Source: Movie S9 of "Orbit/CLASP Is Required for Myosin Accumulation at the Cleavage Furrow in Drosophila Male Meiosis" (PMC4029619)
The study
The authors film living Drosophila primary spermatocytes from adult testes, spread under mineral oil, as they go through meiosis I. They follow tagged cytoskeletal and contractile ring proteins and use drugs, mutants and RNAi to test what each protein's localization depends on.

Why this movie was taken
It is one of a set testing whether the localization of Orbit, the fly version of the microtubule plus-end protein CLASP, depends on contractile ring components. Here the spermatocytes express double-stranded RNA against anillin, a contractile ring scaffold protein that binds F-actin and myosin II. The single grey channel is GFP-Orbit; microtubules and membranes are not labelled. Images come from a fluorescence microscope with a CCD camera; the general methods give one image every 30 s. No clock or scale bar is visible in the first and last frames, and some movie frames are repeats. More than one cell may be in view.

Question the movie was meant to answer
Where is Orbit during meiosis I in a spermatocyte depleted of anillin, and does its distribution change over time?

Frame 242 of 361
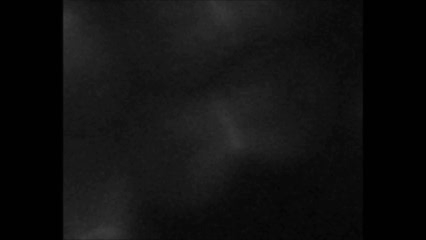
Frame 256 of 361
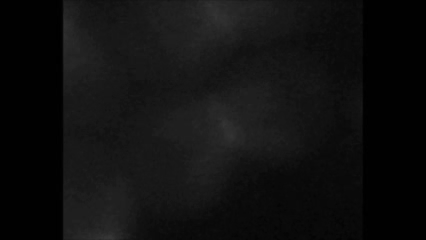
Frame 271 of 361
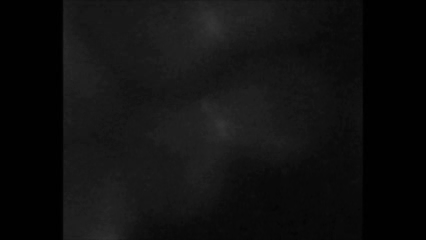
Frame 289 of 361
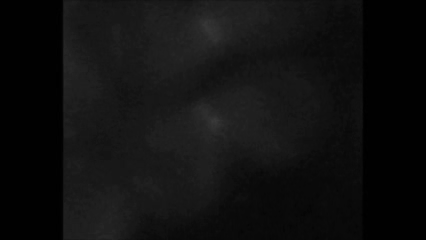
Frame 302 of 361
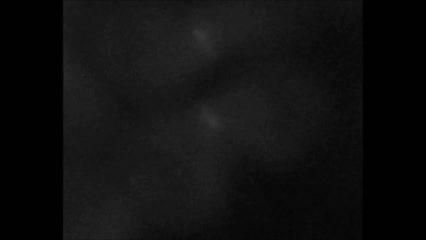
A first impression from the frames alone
The Orbit band parts from the notched cortex while the notch stays, and its brightest point moves to the opposite margin. Seen: at frame 242 the bright end of the band sits at the notch. By 289-302 it is a shorter bar separated from the notch by haze, and by 319-340 the weakened patch lies beside the opposite margin while the notch remains. The brightest point moves from the notch side, through the middle, to the far side. Known: anillin helps couple ring, membrane and cytoskeleton, and its loss destabilises late furrows. Inference: the Orbit structure may lose its link to the cortex on one side, with the furrow stalling there while Orbit-bearing midzone microtubules keep bundling. Normal off-centre ring closure, with daughter lobes overlapping in depth, could look the same. If it is detachment, anillin would be dispensable for bringing Orbit to the equator but needed to keep it coupled to the furrow tip, which presence or absence at the equator alone would miss.

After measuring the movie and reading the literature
Orbit band leaves one furrow, ends opposite
In one fly sperm-precursor cell depleted of the ring scaffold anillin, the band of Orbit protein at the cell's middle shrinks away from the furrow it first touched and fades beside the opposite edge, but whether it lost its hold or the furrow closed unseen behind it cannot be settled without a membrane marker.

A dividing spermatocyte normally gathers Orbit into a band across its equator, and the furrow squeezes that band into a spot. In this anillin-depleted cell (1 of 1 fully visible) the band assembles, reaches the lower-right furrow, then leaves it. The test that would decide why, a membrane or myosin marker in depth, cannot be run on one blurred grey plane, and there is no second anillin movie.

The movie has about 23 distinct images, eight covering the event. The lower end of the bar lies 17 pixels from the notch at frame 236, 42 at 283-299 and about 67 at 330-346; the brightest point climbs 49 pixels while the notch barely moves. The bar fades far more than the haze, so bleaching is not the cause. The first reader's description is right.

A gap need not mean detachment. In a control cell of movie S6 the ring also closes off-centre, and its outer notch is also well away from the ring because the daughters press together along a thin line. So I asked whether such a line exists here. Between mid and 0.6 of the distance from bar to notch, brightness is 0.83-0.97 of that at its sides; the clearest part of the cell-cell gap in the same images dips to 0.44-0.61, and the control's daughters show a dip at every blur tried. This favours a furrow that stopped. Three measurements count against it: elsewhere the cell-cell gap reaches only 0.66-0.92, so a real boundary can be missed; the notch deepens from about 15 to 19-29 pixels, so regression is not shown; and the control's dip weakens to 0.52-0.68 late on. I hold one-sided failure at about 55% and hidden off-centre closure at about a third.

Anillin as the specific tie between Orbit and the furrow is untested. In a Pebble-depleted cell the Orbit midzone also collapses towards one margin, so this may be how a failing furrow looks. The upper neighbour's bar also ends near the shared margin, but it is cut by the frame and not independent.

The paper states that the Orbit ring forms and then disappears without anillin, and Fig 6C appears to show these very cells; the one-sided path is not described. The same laboratory later reported one-sided removal of myosin, anillin and septin rings in COPII-depleted spermatocytes. What remains new is small: Orbit, in an anillin-depleted cell, leaves by one side before it vanishes.

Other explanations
1. Normal off-centre ring closure with daughter lobes overlapping in depth: about 33%. For: the control S6 cell closes off-centre and its outer notch also lies tens of pixels from the ring; the S9 notch deepens; parts of a real boundary in S9 are unresolved. Against: little dip along the bar-to-notch line; the bar vanishes, where the control in Fig 7A is a compact bright spot at 30'.
2. Focus drift or cell rolling that brings different parts of a standing ring into view: about 10%. For: strong blur, cells flatten and move. Against: the neighbour's bar moves the opposite way in the image (y 10-15 to about 50, while the target goes 144 to 95), which uniform drift would not give; but the neighbour is cut by the frame edge.
3. Display, compression or bleaching artefact: about 2%. Bar loss far exceeds haze loss.
Within the best explanation, a general failing-furrow behaviour is favoured over loss of an anillin-specific tie; neither is tested.

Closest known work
Nearest: PMC11050551 (passages read), same laboratory, Sar1/COPII RNAi spermatocytes: myosin and anillin-septin rings form, then are removed from one side of the furrow, which returns towards its initial state. Same: one-sided loss after normal assembly, same cell type. Differs: COPII depletion, other markers. Left as new: only that Orbit in an anillin-depleted cell takes a one-sided path before vanishing.
PMC4029619 (source, opened): Orbit ring forms and is lost without anillin; sidedness not mentioned in the passages read.
PMC8870657 (review, opened): cites Goldbach and coworkers that anillin is needed to maintain Rho1, F-actin and myosin II in late spermatocyte cytokinesis; original not opened.
PMC3325936 (opened): anillin-depleted HeLa cells lose cortical central-spindle tubulin, Ect2 and Plk1; reviews the Drosophila anillin-RacGAP50C link. Same coupling idea, fixed human cells.
PMC12013513 (abstract only): anillin mediates unilateral furrowing in the worm zygote.
PMC3758542 (abstract only): Syndapin couples membrane and ring.

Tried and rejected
Adjacent-frame comparison: most frames are repeats, so distinct images were averaged. A fixed threshold merged bar and spindle haze before f252; half-maximum of local contrast was used. The automatic top-to-gap distance hit its limit at f205-267 and the f205 notch fit is wrong; both ignored. Notch-to-bar distance alone does not separate failure from off-centre closure (control S6 also has a gap). Furrow regression: not shown, notch depth rises. S3 ends before ingression and gave no late control.

